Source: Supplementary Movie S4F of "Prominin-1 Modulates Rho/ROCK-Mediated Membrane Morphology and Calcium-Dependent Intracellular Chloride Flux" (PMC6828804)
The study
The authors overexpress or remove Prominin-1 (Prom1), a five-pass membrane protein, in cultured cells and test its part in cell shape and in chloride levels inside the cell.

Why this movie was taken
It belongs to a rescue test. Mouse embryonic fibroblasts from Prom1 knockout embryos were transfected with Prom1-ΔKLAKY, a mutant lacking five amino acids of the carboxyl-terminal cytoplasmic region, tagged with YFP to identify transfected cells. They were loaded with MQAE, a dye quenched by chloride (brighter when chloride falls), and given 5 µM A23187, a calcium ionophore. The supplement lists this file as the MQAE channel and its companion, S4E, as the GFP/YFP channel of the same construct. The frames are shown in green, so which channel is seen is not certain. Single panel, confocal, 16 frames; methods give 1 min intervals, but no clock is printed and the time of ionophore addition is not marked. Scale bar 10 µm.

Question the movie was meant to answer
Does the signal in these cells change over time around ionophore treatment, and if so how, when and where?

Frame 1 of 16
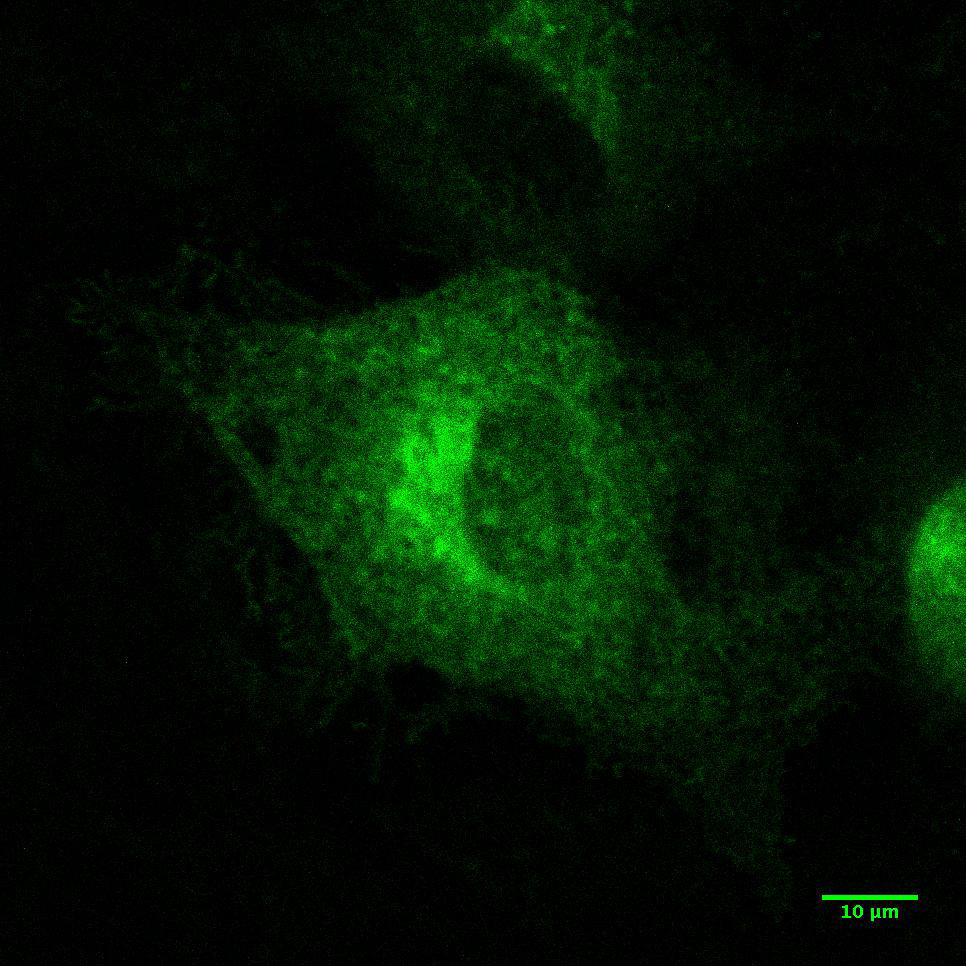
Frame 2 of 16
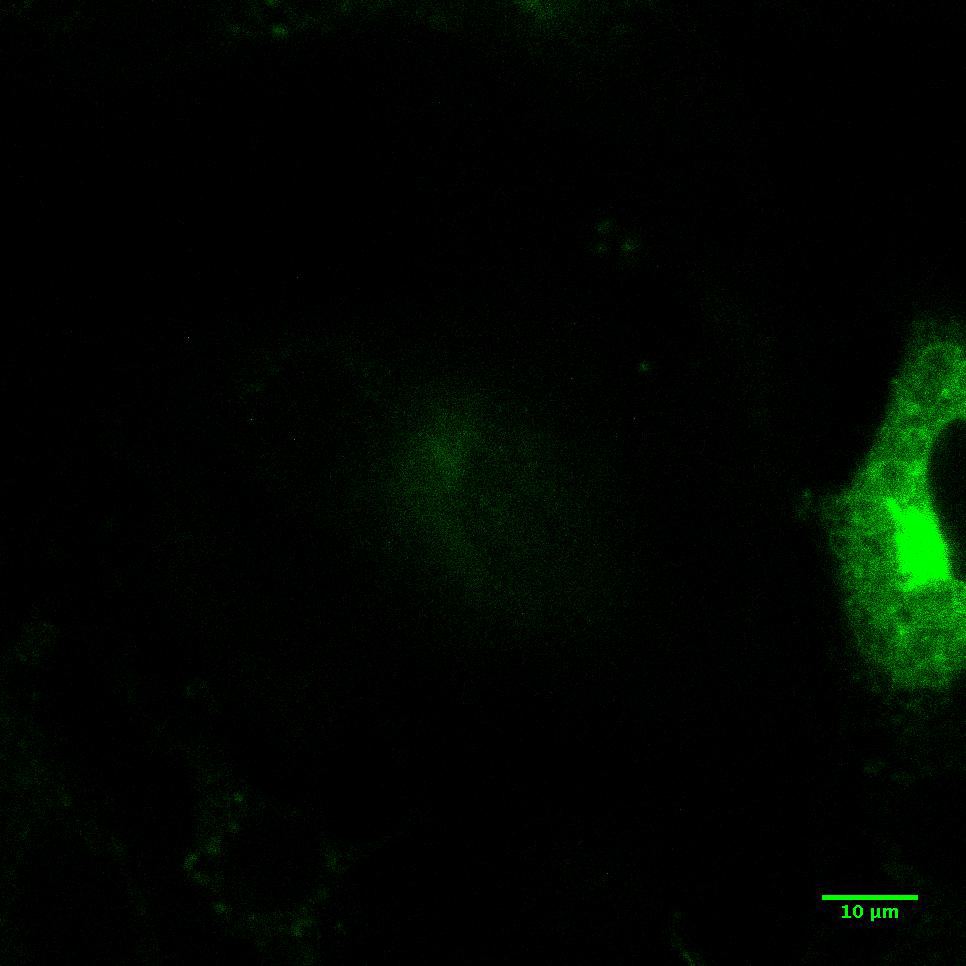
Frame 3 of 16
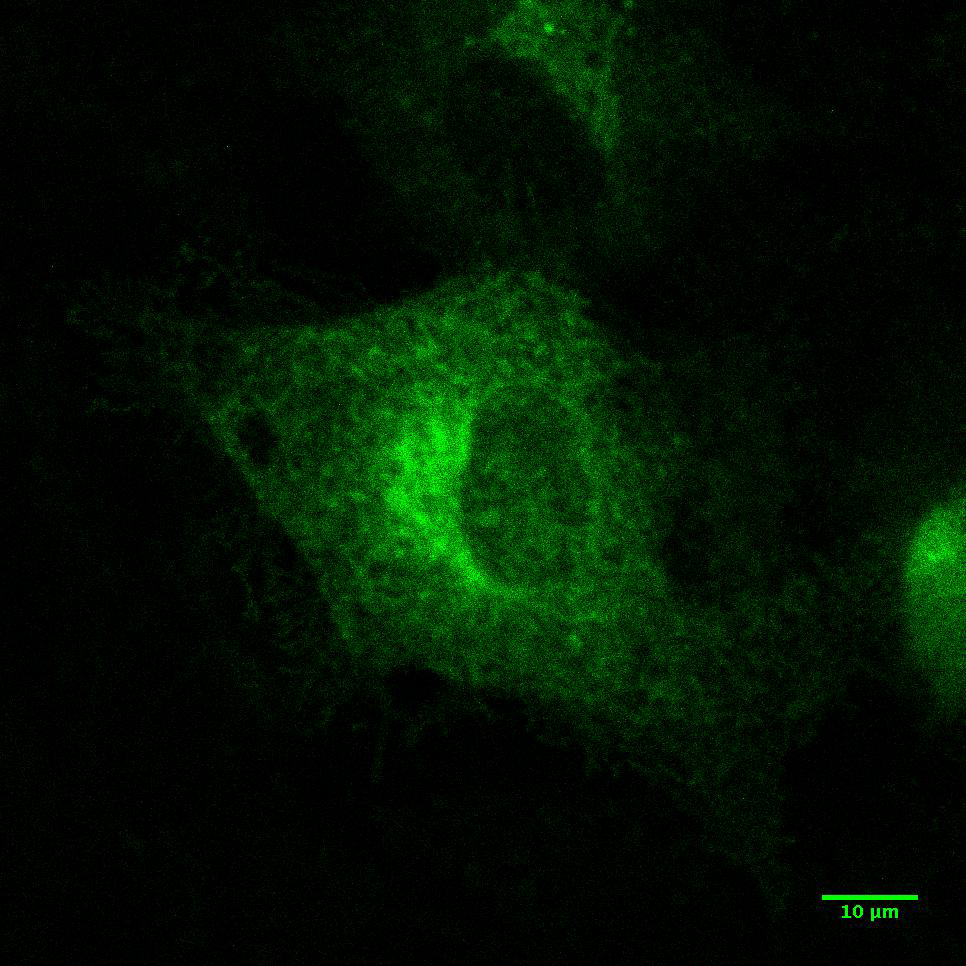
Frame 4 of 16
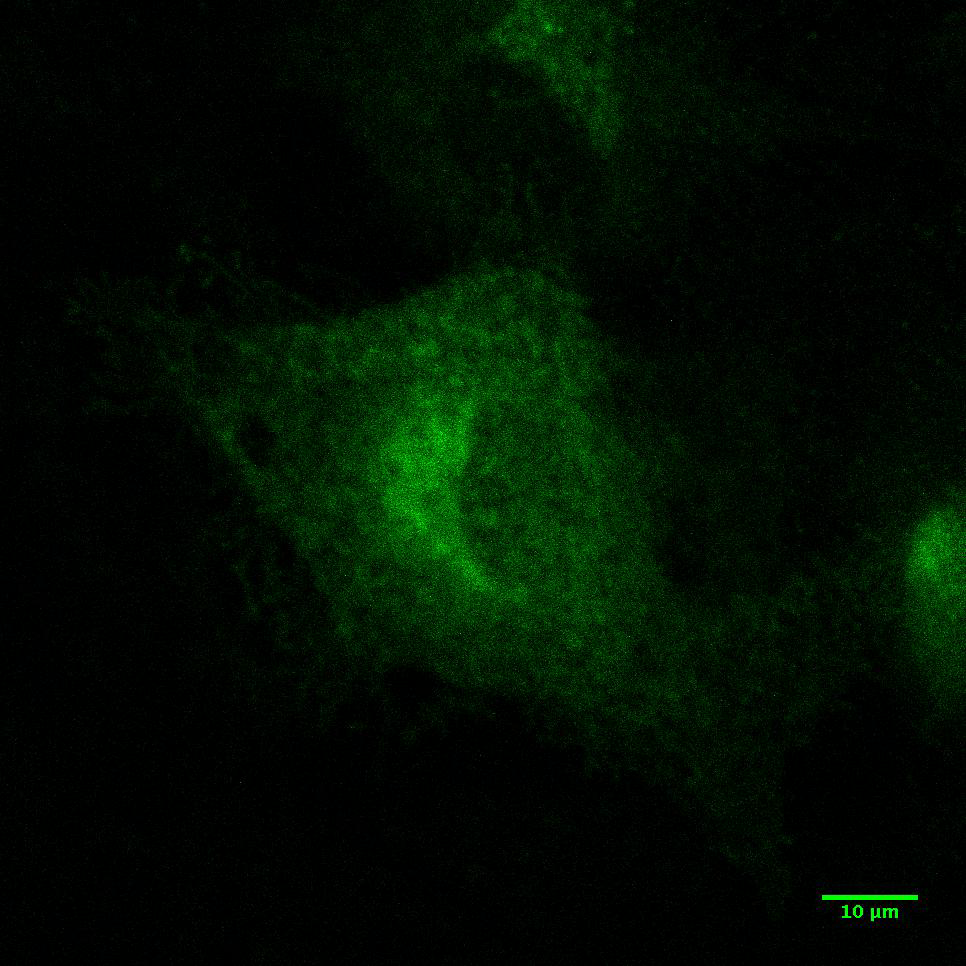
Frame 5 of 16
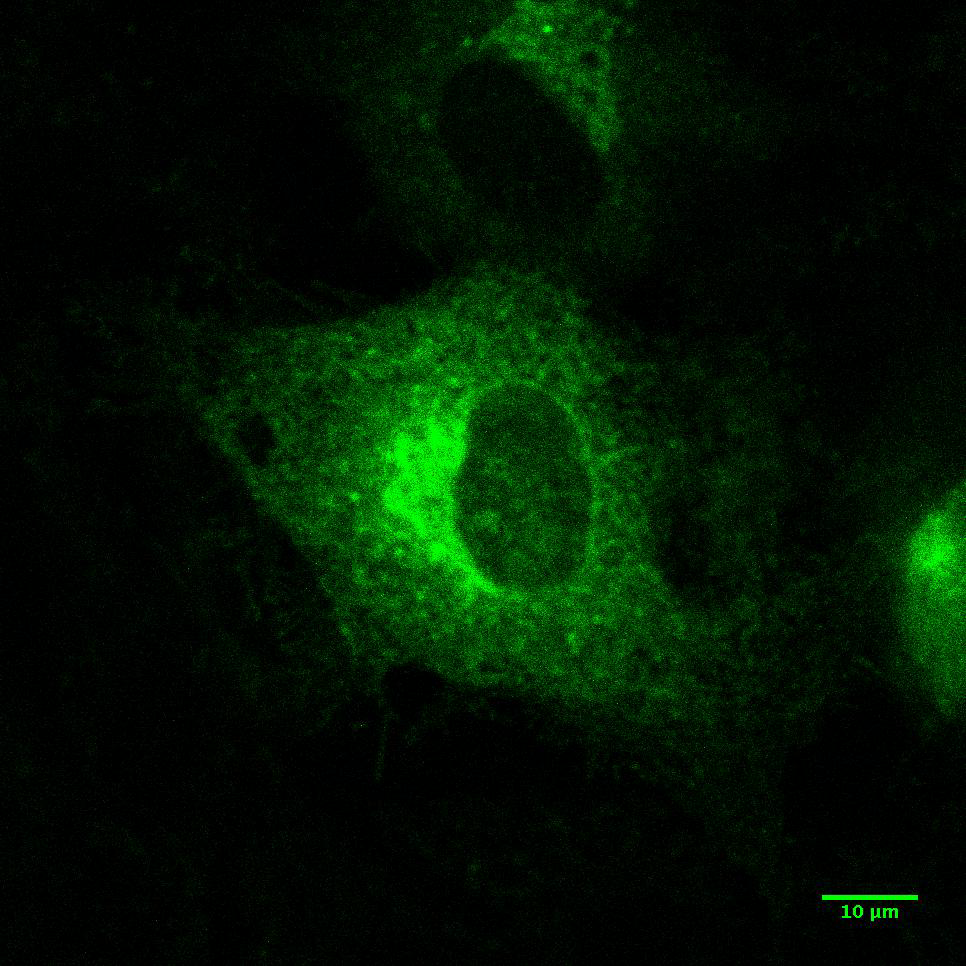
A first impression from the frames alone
Dye brightening is as large in neighbours without visible YFP as in the mutant-expressing fibroblast. Earlier notes report that MQAE over the expressing fibroblast's nucleus about doubles from frame 1 to 16, with a 2.0- to 2.2-fold rise over nuclei of neighbours with no visible YFP. If these knockout cells lose chloride without the construct, A23187 is probably acting through channels that need no Prom1, or the dye rises for another reason (continued ester cleavage, dye uptake, focus). Either way, this field shows no mutant-specific rescue. The dye data are not in the frames shown here. This movie contributes the map of which cells express.

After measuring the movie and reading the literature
Mutant-expressing cell brightens much like most neighbours
In one field of cells lacking Prominin-1, a chloride-sensitive dye roughly doubles in the one cell strongly carrying a shortened Prominin-1 and in three of four measured neighbours without it, as the paper's own graph for this non-rescuing mutant would lead one to expect.

What could not be tested comes first. The full-length and wild-type dye movies were not opened, no vehicle, blocker or calibration data exist here, and leakage of YFP into the dye channel could not be measured. Only one cell in this field expresses the mutant strongly.

Fibroblasts lacking Prominin-1 were given a shortened, YFP-tagged Prominin-1, a dye that brightens when chloride falls, and a calcium ionophore. The claim was that neighbours without the mutant brighten as much. S4F is the YFP map and S4E the dye, the reverse of the supplement's labels.

Over the expressing nucleus the dye rises 2.00-fold. Of four nuclei with YFP at background, three rise 2.00-2.13-fold and one only 1.47; one of the three sits at the frame edge and gives 1.87 by median. The time course is alike in the three compared. The upper neighbour contains YFP and is a weak expresser, so the statement does not hold for every neighbour. Cytoplasm varies more, from 1.59 to 2.74, and tiles show a slight trend toward expressing areas. If a tenth of the YFP leaked into the dye channel, the expresser's true rise would be 2.3. Focus wanders; YFP in the central cell is nearly the same at frames 1 and 16, though nucleus/cytoplasm dye ratios do not match perfectly.

Two other dye movies show rises without Prominin-1: one untransfected knockout cell (2.5-fold overall, nucleus back at baseline) and one GFP-only cell (2.6-fold, neighbour 1.7-2.0). Cells thus vary as much as a modest mutant effect would.

The paper already plots this. Knockout, control and mutant cells climb about 2.5-3-fold, mutant and control not differing significantly, and full-length nearly 6. Knockout is said to halve the response. Supplementary Figure 7A prints this field; Supplementary Figure 5 shows the same construct's fibres but no dye. 'No mutant-specific rescue' therefore agrees with the authors, though their 'failed to occur' is stronger than their graph. Only the neighbour comparison is unprinted.

Why knockout cells brighten is untested. Other calcium-activated channels are plausible, and so is dye handling: puncta grow, no wash is described, and the buffer holds 128 mM NaCl. With a constant borrowed from mouse neurons, a doubling would need about 114 mM chloride to leave, which is a caution only. I put the ordinary reading at about 80% and the interest low.

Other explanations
1. Chloride leaves through endogenous calcium-activated channels such as ANO6. For: such channels exist in HEK293 (PMC8124839); the KO plate signal steps up modestly at A23187 (about 350 to 450). Against: no blocker or calibration; other cell type; the S3B nucleus ends at its starting level. Contributes, about 50%.

2. Dye loading, redistribution or sequestration. For: bright puncta grow in S3B, S4A and S4E; 5 mM MQAE is added and no wash is stated; S3B whole cell rises 2.5-fold while its nucleus does not. With a quench constant of 8.79 per M borrowed from vomeronasal neurons, 2-fold would need about 114 mM chloride lost and 5.8-fold about 546 mM; a warning, since the constant varies by cell. Against: the plate baseline is fairly flat before A23187; nuclei in this field rise too. Contributes, about 60% (overlaps with 1).

3. Focus or gain change. For: frames 2-5, imperfect nucleus/cytoplasm match, TL. Against: central YFP at frames 1 and 16 nearly equal. As the whole effect about 7%; it may account for part of the differences between cells.

4. Neighbours are weakly transfected. True for T, possible for L1; L2, B, TR and TL are at YFP background. As the whole explanation about 5%.

5. ΔKLAKY partly rescues, hidden by spread or bleed-through. About 10%; Fig. 5C (8 cells, n.s. against 3 controls) argues against but has few controls.

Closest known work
Nearest: PMC6828804 (opened), the source. Same: ΔKLAKY-expressing KO cells brighten like control KO cells. Differs: separate transfections, not neighbours in one field. All that is left as new is that paired comparison, for one expresser and four negative nuclei.
PMC8124839 (opened in passages): endogenous calcium-activated chloride channels in HEK293, attributed to ANO6; makes a Prom1-independent route plausible; patch clamp, other cells.
PMC4678706 (opened in passages): calibrated MQAE in vomeronasal neurons, 12% rise to urine; same dye, other cells and stimulus.
PMC8361169 (opened in passages; abstract): no anion channel activity found for TTYH proteins, the homologues behind the Prom1 idea.
PMC11405016 (opened in passages): Prom1 and Ttyh1 in vesicle formation; the passages returned contained no chloride test.

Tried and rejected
- Whole effect as focus drift: unlikely for frames 1 to 16 from the central cell's YFP; not excluded cell by cell, as negative cells lack a YFP reference.
- Saturation or lateral drift in S4E: at most 0.4% of pixels and about 2 pixels from frame 8.
- Earlier brightening in the expresser: not found against L2 and B.
- Dye fold against YFP by tile: slight positive trend, non-independent tiles.
- T as a negative: rejected, it has YFP.
- Right-hand region: measured (2.84) but not classified, because of puncta and intermediate YFP.
- More negatives sought after review: TR agrees by mean and not quite by median; TL does not agree.
- Bleed-through: only bounded by assumption, needs single-label controls.
- Sensitivity: the measure sees a larger rise in the S4A GFP cell than in its neighbour (2.58 against 1.68-2.00); not tried on the full-length movie.

